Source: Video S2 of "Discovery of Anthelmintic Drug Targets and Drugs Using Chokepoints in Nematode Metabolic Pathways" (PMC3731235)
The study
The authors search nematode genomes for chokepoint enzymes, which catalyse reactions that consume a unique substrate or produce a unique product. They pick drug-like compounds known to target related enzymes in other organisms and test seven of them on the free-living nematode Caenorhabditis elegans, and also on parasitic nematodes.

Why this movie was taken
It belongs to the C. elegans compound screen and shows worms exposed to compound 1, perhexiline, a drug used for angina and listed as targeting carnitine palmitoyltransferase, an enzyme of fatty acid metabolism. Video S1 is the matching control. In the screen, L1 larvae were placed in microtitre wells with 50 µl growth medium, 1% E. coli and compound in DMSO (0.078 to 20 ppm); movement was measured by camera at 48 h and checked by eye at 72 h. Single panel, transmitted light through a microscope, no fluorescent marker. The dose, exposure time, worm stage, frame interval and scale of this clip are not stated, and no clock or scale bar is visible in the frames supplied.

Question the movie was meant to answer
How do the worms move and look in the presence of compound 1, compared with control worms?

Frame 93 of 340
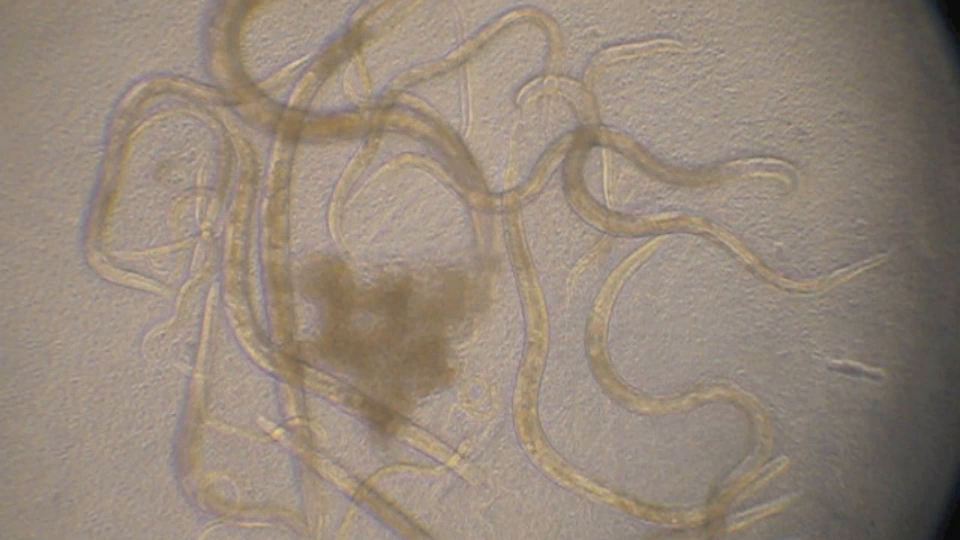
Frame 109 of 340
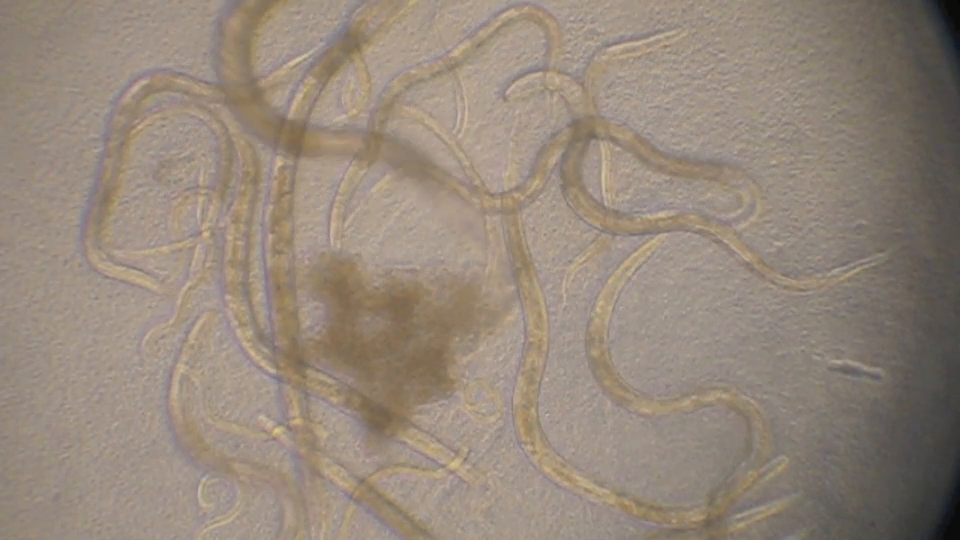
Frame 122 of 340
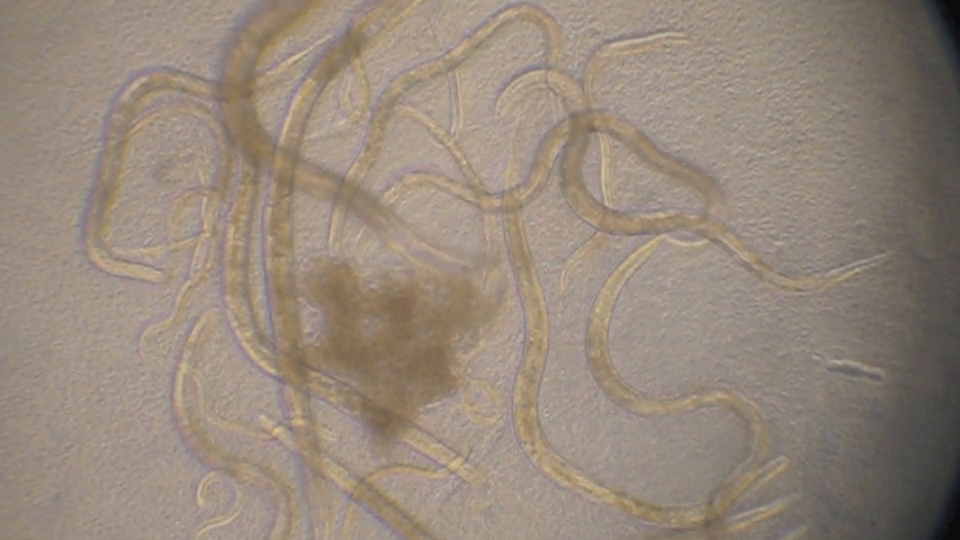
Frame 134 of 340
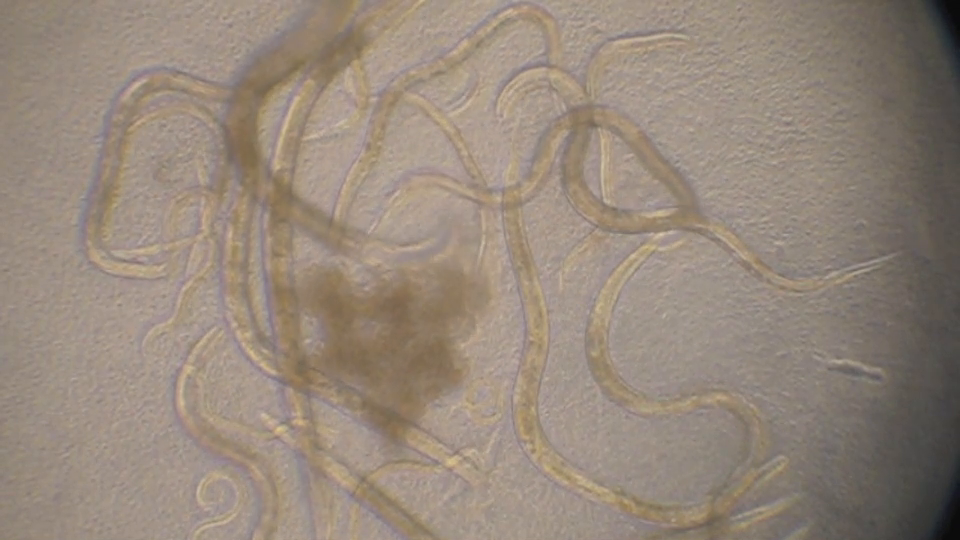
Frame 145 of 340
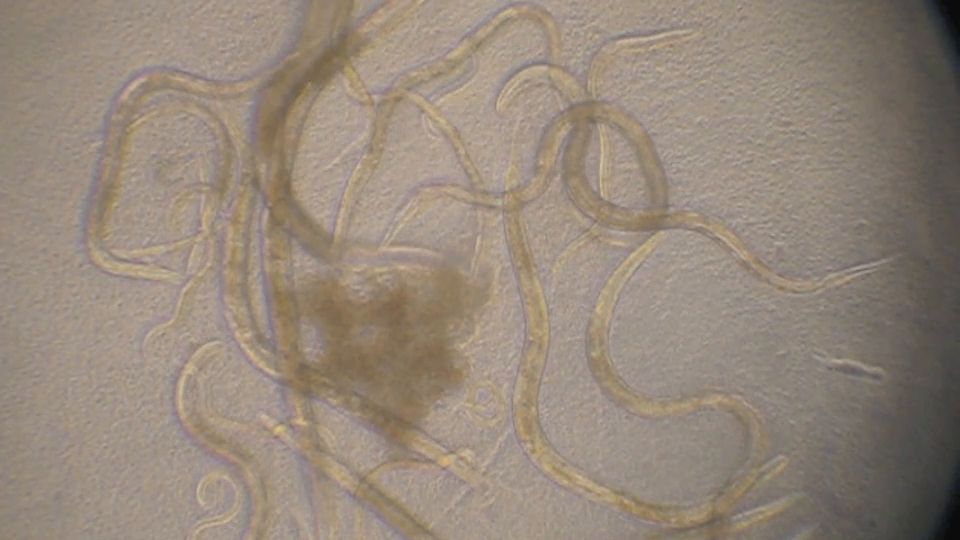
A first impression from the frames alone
The thick worm loses visible length at the free end, supporting real withdrawal rather than sideways drift. Seen: the body in view is a long arch plus descending limb until about frame 93, but mostly a shorter hanging piece from about 193. By eye roughly a third less body lies in the field, and the point where it crosses the top edge moves steadily along that edge. The bend had already closed on the free end, probably the head. Inference: bends moving to the head together with loss of body from the field are what slow backing should produce. This separates backing from sideways drift, which the notes left open. The reversal would last for seconds at ordinary video rate, longer than a brief startle. Depth tilt (about 281-299) and hiding of the tip in the clump could mimic part of the loss.

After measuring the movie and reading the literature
A drug-treated worm backs up and swings sideways
In the perhexiline movie one large worm loses about a third of its visible length while its body bends travel from tail towards head, which fits an ordinary worm reversal; but much of the lost length comes from the body swinging round, and nothing ties the event to the drug.

A worm that backs up should move towards its tail and pass bends from tail to head. The first reader argued from loss of visible length. I measured length, bend travel and displacement in that one worm.

The free end looks like a head: clear, with a tube and bulb-like spots, and dark gut starting behind it. No grinder is resolved. The clear-to-gut junction gave a body mark independent of the tip.

The loss is real. Mark to top edge is 325-347 px at frames 115-138, 289 at 156, 299 at 185, 233 at 216 and 193 at 340, with 11-16 px trace error. Raw values from frame 80 (407 px) suggest 42% by frame 216, but dense frames show my early mark was 25-30 px too far forward, so about a third is right. The loss is stepped, with level stretches at 156-185 and 216-256. The final step crosses tilted frames and is weak.

Length loss alone does not prove backing. Over frames 80-216, rotation and sideways motion without any axial motion would remove 112 of the 174 px lost. Where the mark is secure (115-216), the front of the body retreats only 59 px along its own axis, tailward in 5 of 10 intervals, mostly in one burst at 185-204. The sign of length change matches bend direction in 15 of 22 intervals, with 6 against.

Bend travel is the stronger evidence. Bends move headward in 14 of 15 intervals from frame 72 to 216, and in 5 of 5 from 115 to 156. In frames 1-60 they move tailward in 3 of 3, so the measure can report either direction. Sideways drift cannot do this. The likely account is a switch to a slow, interrupted reversal near frames 60-80, with a large body swing added. Withdrawal 'rather than' drift should read withdrawal plus swing.

The paper reports slowness and twitching and plots percent motility; I found no mention of backing in the passages, Figs 3 and 5, Table 1 or Texts S1-S2. Tail-to-head bends during short reversals are standard in wild type (PMC5780044), and seconds-long reversals after touch or a compound are known (PMC12507281).

Trigger, duration and drug effect are untested: one worm, no clock, no stated dose, and no worm measurable in the three other movies opened. The event is real, ordinary and of low interest.

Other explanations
1. Mostly sideways swing and straightening of the body, with little true backing (about 17%). For: up to 112 of 174 px of the loss over f80-216, secure axial retreat only 59 px. Against: headward bends in 14 of 15 intervals f72-216 and an axial burst at f185-204 (+40 px). Swing is certainly present; the question is its share.

2. Free end is the tail, so headward bends and exit would be forward movement (about 5%). For: no grinder resolved. Against: clear tube, bulb-like spots, gut starting behind, blunt sweeping tip.

3. Depth tilt or burial of the tip as the main cause (about 3%). For: tilt clear at f281-299, tip often buried. Against: mark lies behind the tip, and the main loss ends by f216.

4. Stage drift or splice (<1%): debris fixed.

5. Perhexiline-specific prolonged backing: no test possible (one worm, no clock, no dose, no matched control).

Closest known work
Nearest: PMC5780044 (opened). Wild-type C. elegans move forward with anterior-to-posterior bends and make occasional short reversals with posterior-to-anterior bends. Same wave signature; no drug, whole body tracked there.

PMC12507281 (opened): control reversals about 1 s, nicotine 4.7 s, gentle touch 4.9 s. Prolonged and touch-evoked reversals are known; other compound, timed, many worms.

PMC7986531 (opened): reverse undulation after head touch in wild type.

PMC3731235 (source, opened): slow and twitchy on perhexiline, reversal not scored. Search for perhexiline in C. elegans gave only the source as relevant.

Left as new: only that this one worm in Video S2 does it. No new biology.

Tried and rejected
- Gut granules as marks: too blurred; pharynx/gut junction used.
- Single-point curvature maxima: dominated by trace ends; replaced by whole-profile shift fits with perturbed traces.
- My first figure of 42% loss: inflated by mark placement before f107.
- Whole-trace axial displacement (+162 px by f216): depends on the length used and the mark; replaced by a fixed anterior piece.
- Looped neighbour as forward control: no clear direction.
- Temporal spectra as a clock: frame rate unknown; no seconds claimed.

